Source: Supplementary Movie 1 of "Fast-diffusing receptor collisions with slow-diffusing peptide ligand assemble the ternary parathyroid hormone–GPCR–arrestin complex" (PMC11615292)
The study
The authors use TIRF microscopy of live cells to follow single molecules of parathyroid hormone (PTH), its receptor PTH1R (a G protein-coupled receptor) and β-arrestin at the plasma membrane.

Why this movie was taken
It is an example of the two-colour single-molecule recordings. A HEK293 cell on fibronectin-coated glass expresses PTH1R fused to mNeonGreen (green) at low density. It is stimulated with 10 nM PTH(1-34) labelled with the dye TMR (red). TIRF shows only fluorescence close to the cover glass. Left: green channel. Middle: red channel, same field. The yellow square is the region used for analysis; the two small panels at right (green above, red below) appear to be enlargements of it. The recording is 5 min. The methods say two-colour recordings alternate the lasers, with 25 ms exposures, and leave about 30 s before ligand is added; no clock or addition mark is visible in the first and last frames. Scale bar 5 µm.

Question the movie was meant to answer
Where do receptor and labelled ligand spots appear over time, inside and outside the cell area, and how do they move?

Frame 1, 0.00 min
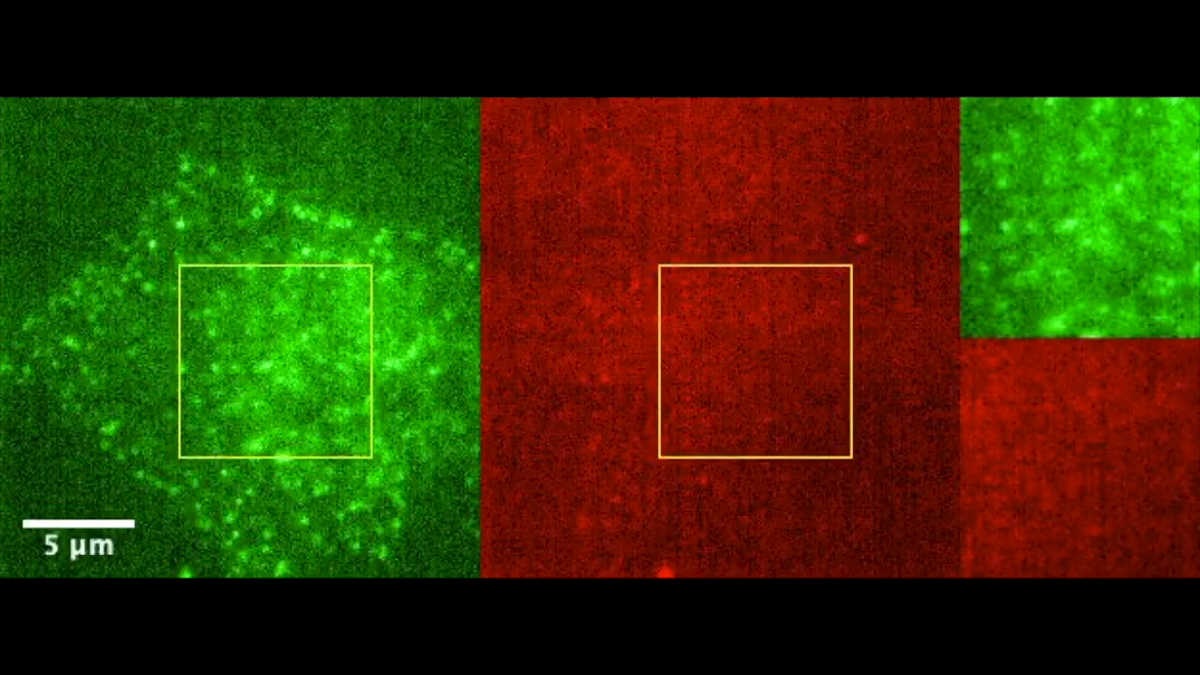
This HEK293 cell carries PTH1R, a class B GPCR, at low density in the membrane facing the glass, so individual receptors can be resolved as they diffuse. In other work, the C-terminal part of PTH(1-34) docks onto the receptor's large extracellular domain, then its N-terminus enters the transmembrane bundle. That activates Gs and cAMP production, and later β-arrestin binding and endocytosis. The experiment asks where TMR-labelled hormone arrives: directly onto receptors from the medium, or also onto cell membrane or coated glass without receptor.

The cell now appears to be unstimulated, although no addition mark confirms this. PTH1R-mNeonGreen forms discrete spots across the adherent membrane, clearest in the thin margins, where they trace the cell's angular outline. Toward the centre the spots merge into haze, probably from crowded or fast-moving receptors plus some receptor in transit inside the cell or cell autofluorescence. Brighter spots could be several receptors close together, a cluster or a vesicle; brightness alone cannot decide.

The TMR channel holds mostly diffuse background, with only a few faint spots, perhaps autofluorescence or impurities, and no ligand pattern matching the receptor-bearing footprint. mNeonGreen reports receptor position, not activation, and one frame cannot show mobility.

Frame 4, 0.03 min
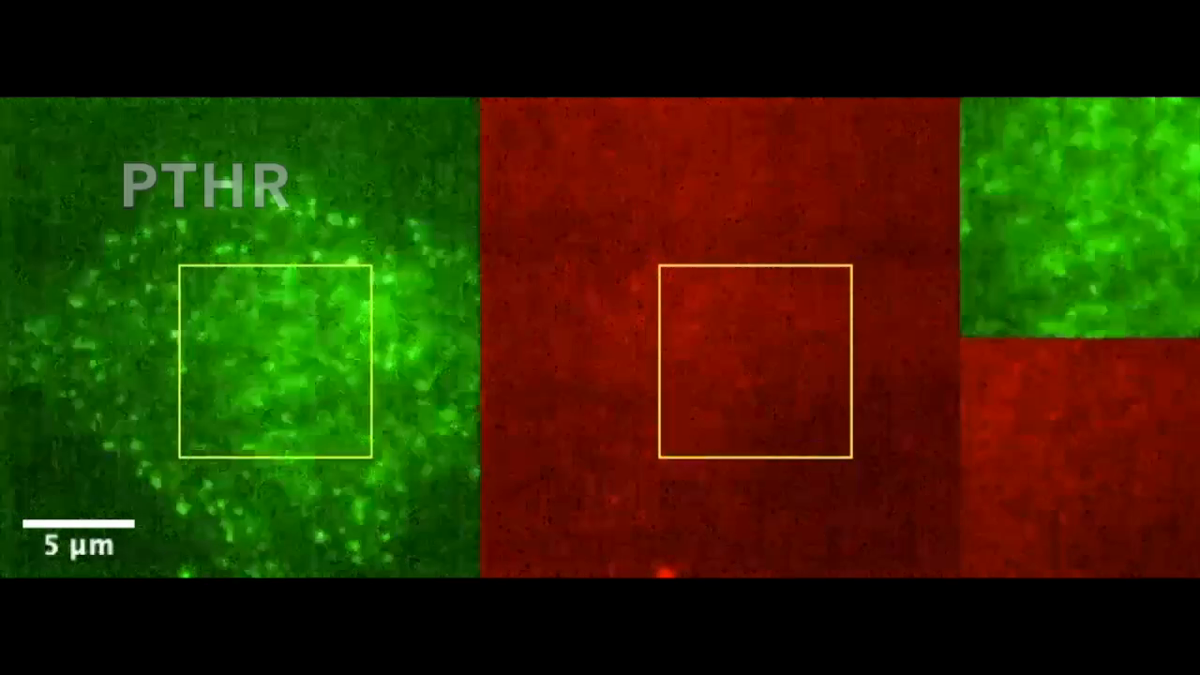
Unliganded PTH1R is probably diffusing laterally in the adherent membrane. Within about two seconds, most receptor spots in the thin margins have been replaced by a new arrangement, while the cell's overall footprint stays roughly the same. GPCRs in other cells often diffuse at around 0.1 µm²/s, or nearly 1 µm in this time. That is close to the spacing between spots here, so individual receptors cannot be matched between these views. Bleaching, and receptors entering or leaving the TIRF layer, could add to the turnover. Central patches brighten briefly and then fade, so they are not evidence of stable clustering, and video compression blurs fine detail there.

The TMR channel still shows no hormone arriving on the cell or the glass. Its one persistent bright spot, at the lower edge, has an mNeonGreen-channel counterpart at the same place and does not move. It is more likely an autofluorescent particle than ligand-bound receptor. This interval therefore serves as a pre-binding baseline.

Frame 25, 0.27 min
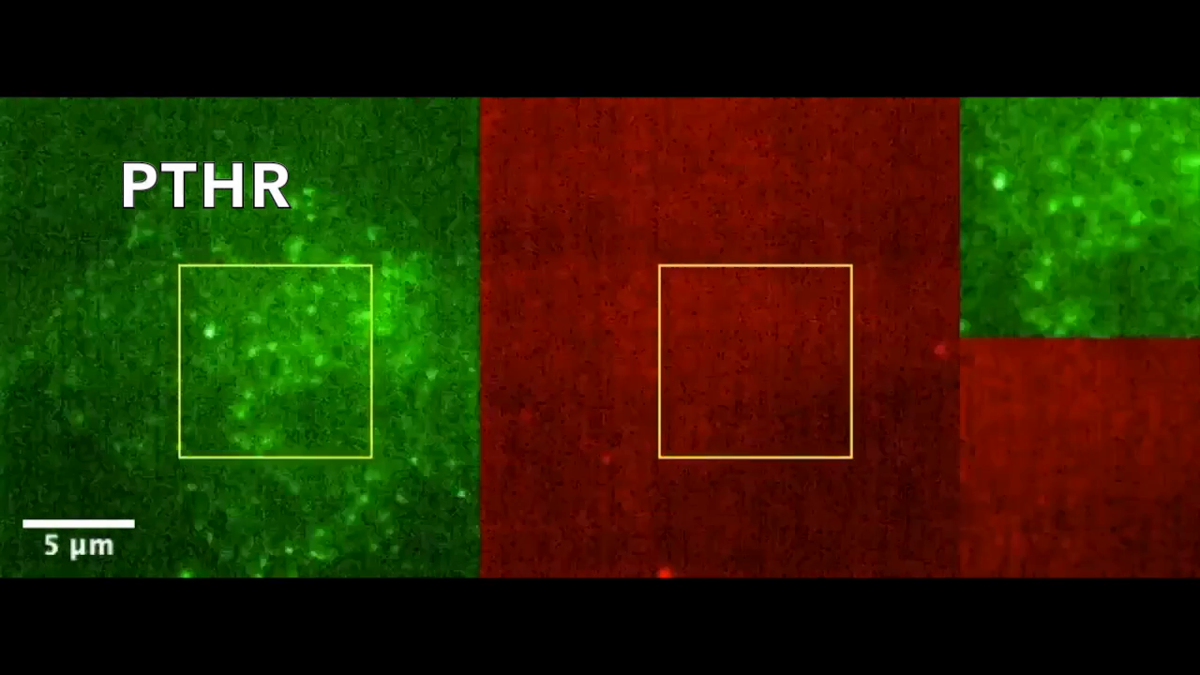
The cell is losing visible PTH1R over these 14 s, most likely because mNeonGreen bleaches under the repeated TIRF exposures. Receptor spots thin out progressively, most obviously along the left margin, and the central haze dims too, leaving individual spots easier to resolve. The margin could also be lifting or retracting from the glass, or leaving the illuminated layer, which might explain the uneven loss. Hormone-driven endocytosis is a poor explanation while there is no sustained ligand signal. The remaining receptors keep rearranging, consistent with diffusion, although one bright central spot reappears in nearly the same place and may be a slow cluster, a confined receptor or a vesicle near the membrane.

In the TMR channel, one spot appears over the cell, stays put for about 3 s and disappears, with no clear receptor spot beneath it. Together with a few other faint spots, it could be an impurity or an early ligand molecule, but nothing yet shows hormone accumulating on receptors.

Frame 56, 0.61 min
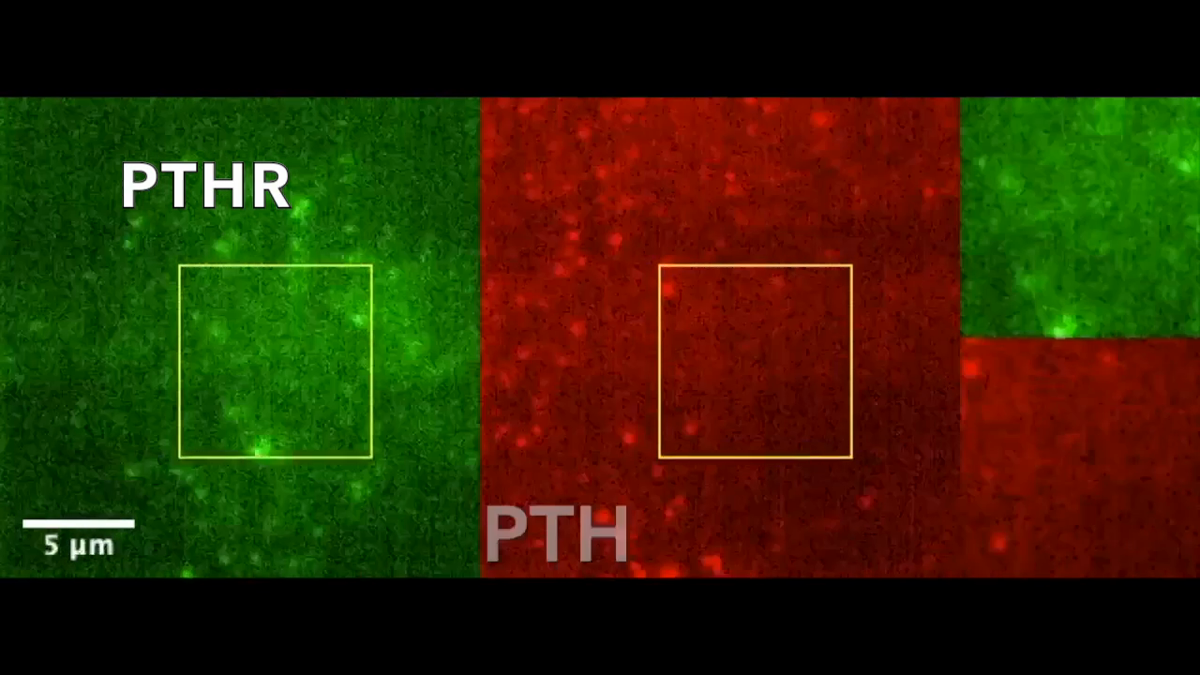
Labelled PTH(1-34) has now reached this field, and it lands mostly away from the cell centre. The TMR channel stayed near baseline until 0.59 min; spots then appeared within one view and multiplied by 0.61 min, as the "PTH" label fades in, which fits addition after roughly 30 s. Measured against the outline the cell showed at the start, glass without visible receptors gains most, about 0.2 spots per µm². The thin margins gain roughly 0.13, and the analysis region almost none. Most of this early hormone is therefore probably adsorbing to fibronectin-coated glass, which this cell's receptors cannot explain. Over the margins it could lie on membrane or on glass nearby. The centre may be spared because its cleft delays entry or because it offers fewer binding sites.

PTH1R-mNeonGreen has kept dimming, largely before hormone arrived, which supports bleaching over endocytosis. A bright receptor patch at the lower edge of the analysis region has kept returning to its place since 0.45 min, so it formed without visible ligand. It has no TMR partner, and may be a cluster or a vesicle near the membrane. Receptor binding is not yet demonstrated.

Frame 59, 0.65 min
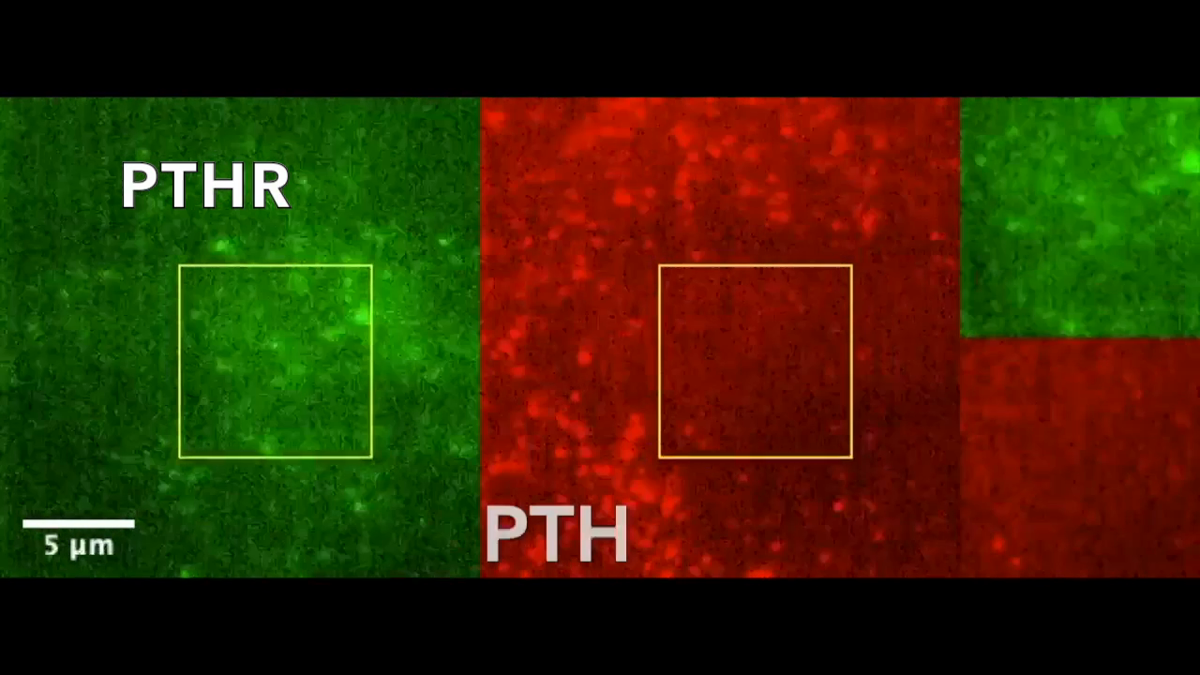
PTH(1-34) is accumulating rapidly around the cell centre, while almost none appears beneath it. In about 2 s, TMR spots go from scattered to crowded on the glass, about 0.4 per µm², merging in places. The thin margins that held receptor spots at the start carry nearly as many, so the dark zone matches the central PTH1R haze rather than the whole original footprint. That is where the cell body probably covers the glass most closely.

About half of the outer spots are found again within 0.3 µm one view, 0.7 s, later, against little more than a tenth expected by chance; about a third remain at 1 to 2 s. Many hormone molecules therefore hold one place briefly and then vanish, by dissociation or bleaching, rather than all sticking permanently to fibronectin-coated glass. A few TMR spots recur near the lower corner of the analysis region, without a clear, lasting receptor partner.

The PTH1R patch at that region's lower edge fades within a second or so, by bleaching, dispersal or leaving the TIRF layer. Lacking a TMR partner, its loss is not evidence of ligand-driven endocytosis.

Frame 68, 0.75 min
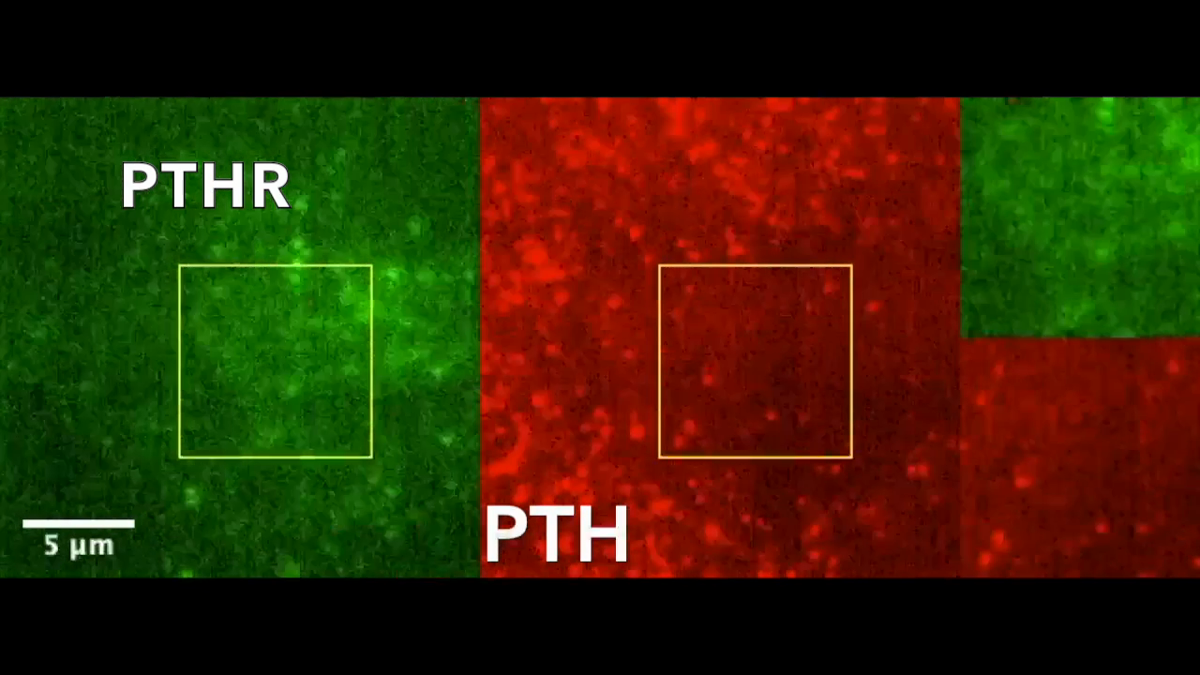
Labelled PTH(1-34) now appears beneath the cell, though far more sparsely than outside it. The analysis region goes from two or three TMR spots to about eight within some 2 s, first toward its lower edge and then farther in, and then stays near that number. This follows the first hormone on the glass by only about 4 s, as diffusion into the cleft allows. Density here levels off near 0.13 per µm², against about 0.5 outside, almost as soon as the outside does. The shortage therefore looks more like fewer places to bind beneath the cell than like slow entry, although limited access is not excluded.

Some hormone stays put. One site near the lower corner is occupied in many views at nearly the same position, and another spot holds its place for about 5 s, whereas PTH1R spots keep rearranging. Mobile receptors might therefore encounter hormone already held at the surface, but no lasting TMR-receptor pair shows this yet.

The lower-edge PTH1R patch briefly returns at 0.68 min, making complete bleaching a poor explanation for its earlier loss; receptors probably regroup there or move in and out of the TIRF layer.

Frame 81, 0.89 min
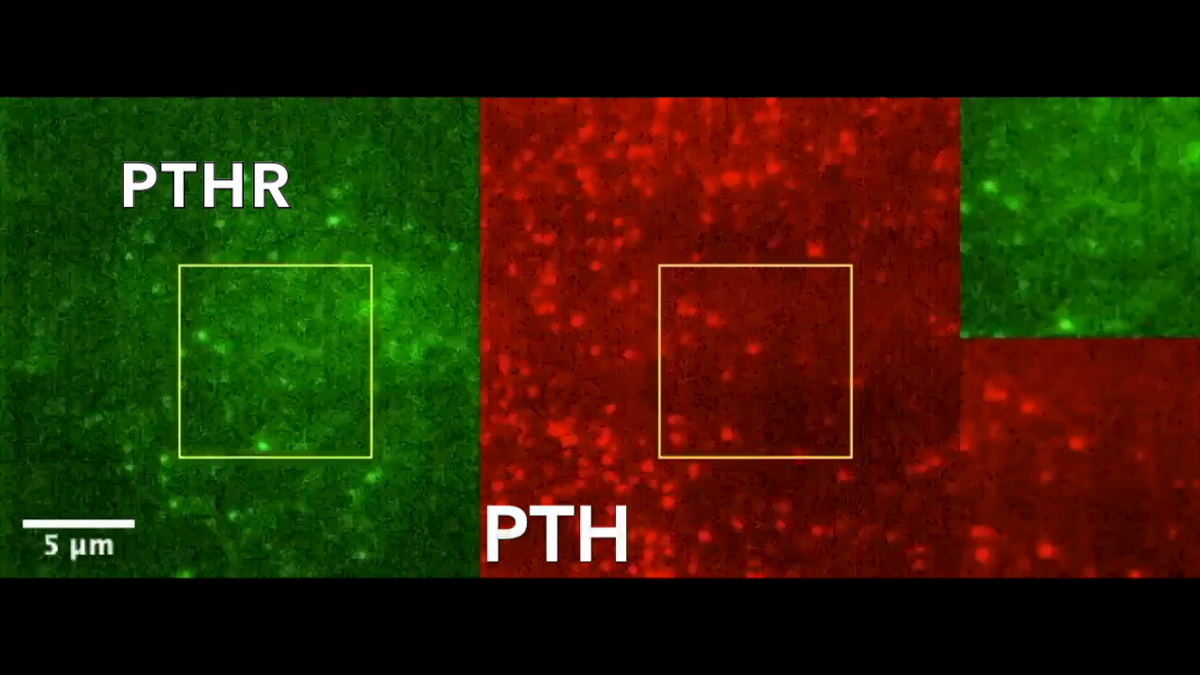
Hormone outside the cell centre is settling after a brief overshoot, while hormone beneath the cell holds at a low level. Around the cell, merged TMR patches thin over about 8 s, yet separate spots stay almost as dense, near 0.5 per µm². Arrival and loss are therefore probably close to balance; mixing of an initially concentrated local dose could explain the overshoot.

Inside the analysis region, the number of PTH(1-34) spots fluctuates around eight without building up. Some hold their place: one near the region's centre stays from 0.78 to 0.89 min, with only a flicker of PTH1R signal on it at 0.87 min. Another, toward the left edge, recurs at one position from about 0.84 min. At 0.89 min a bright PTH1R spot lies on that second hormone spot, within about 0.2 µm. This is the closest approach so far. It is what a mobile receptor meeting held hormone would look like, but the receptor spot was absent one view earlier, so chance overlap remains possible.

Other PTH1R spots keep rearranging. The one at the region's lower edge has no coincident hormone, so receptor binding remains undemonstrated.

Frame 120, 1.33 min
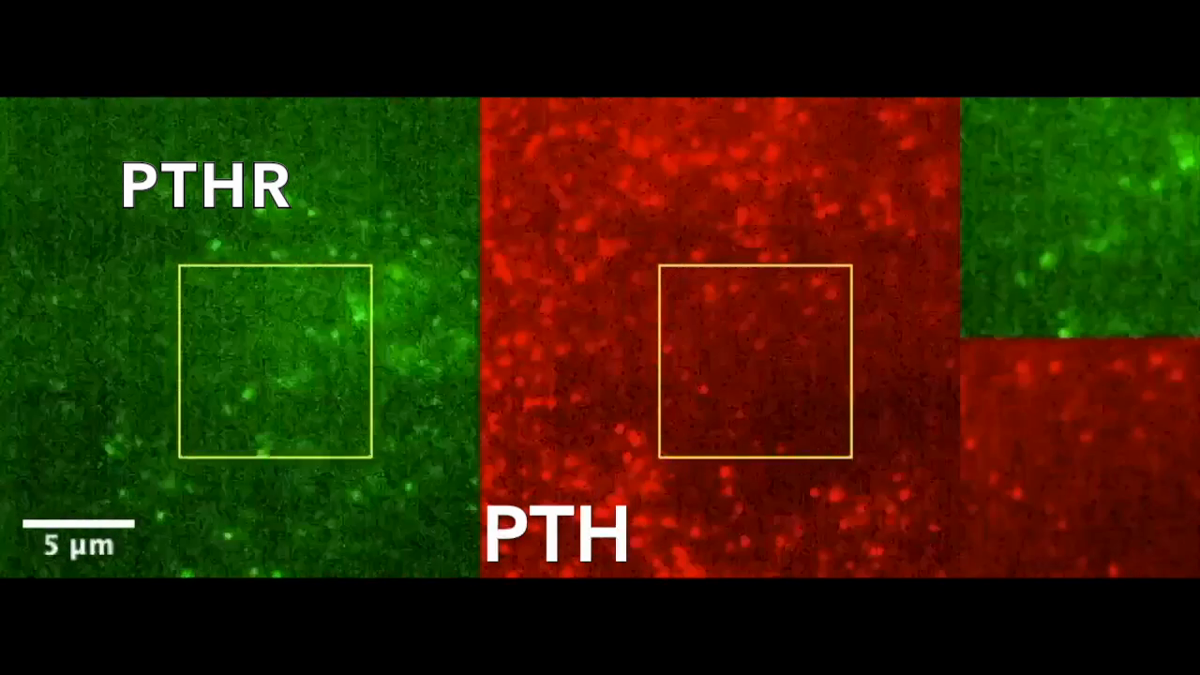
Labelled PTH(1-34) is exchanging at the surface around the cell rather than draining away. Over these 26 s, TMR spots stay near 0.5 per µm² on the glass and repeatedly merge and separate. Arrival and loss are probably near balance, with 10 nM peptide still in the medium replacing molecules that leave or bleach.

Beneath the cell, hormone still does not build up. The analysis region thins to a few spots by 1.25 min, then holds about a dozen at 1.33 min, many toward its upper edge. With so few molecules, such swings need only chance arrivals and departures.

The main event is an encounter. At 1.15 min hormone appears toward the region's left side, beside a PTH1R spot present since about 1.13 min, and keeps its place. At 1.17 and 1.18 min receptor and hormone overlap within about 0.2 µm; by 1.19 min the receptor is gone while hormone remains close by. This fits a mobile receptor briefly meeting held hormone, but a second of overlap cannot separate binding from chance.

PTH1R spots recur at the region's lower edge, without a TMR partner, supporting a ligand-independent confined site. The receptor patch near its upper right corner also occupies a place that held PTH1R before hormone arrived. Hormone lies close to it at 1.33 min but slightly offset.

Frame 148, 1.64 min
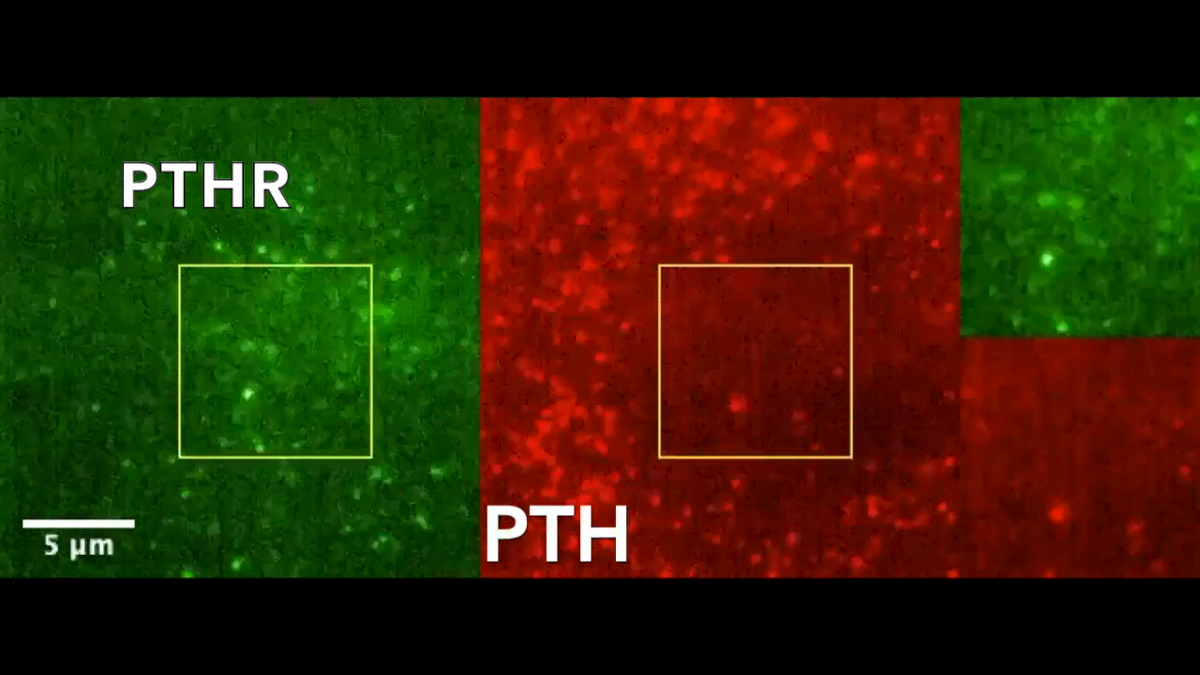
PTH(1-34) is still exchanging rapidly around the cell without building up beneath it, so about a minute after arrival the hormone distribution seems near steady state. Outer TMR spots keep crowding and separating, while the analysis region varies from several spots at 1.43 and 1.58 min to two clear ones now.

One hormone spot near that region's upper left keeps its place from 1.48 to 1.58 min, then is gone, suggesting a molecule held for several seconds or repeated visits to one site. A PTH1R spot lies beside it at 1.48 and 1.54 min, yet roughly half a micrometre or more away. At 1.64 min the brightest receptor spot, where one also appeared at 1.33 min, has a TMR neighbour offset by a similar distance in another direction. A single fixed channel misalignment would not explain both offsets, so these remain near approaches, not demonstrated binding.

The PTH1R haze persists, giving no sign of substantial endocytosis yet. The lower-edge receptor patch recurs at 1.38 and 1.48 min, still without hormone.

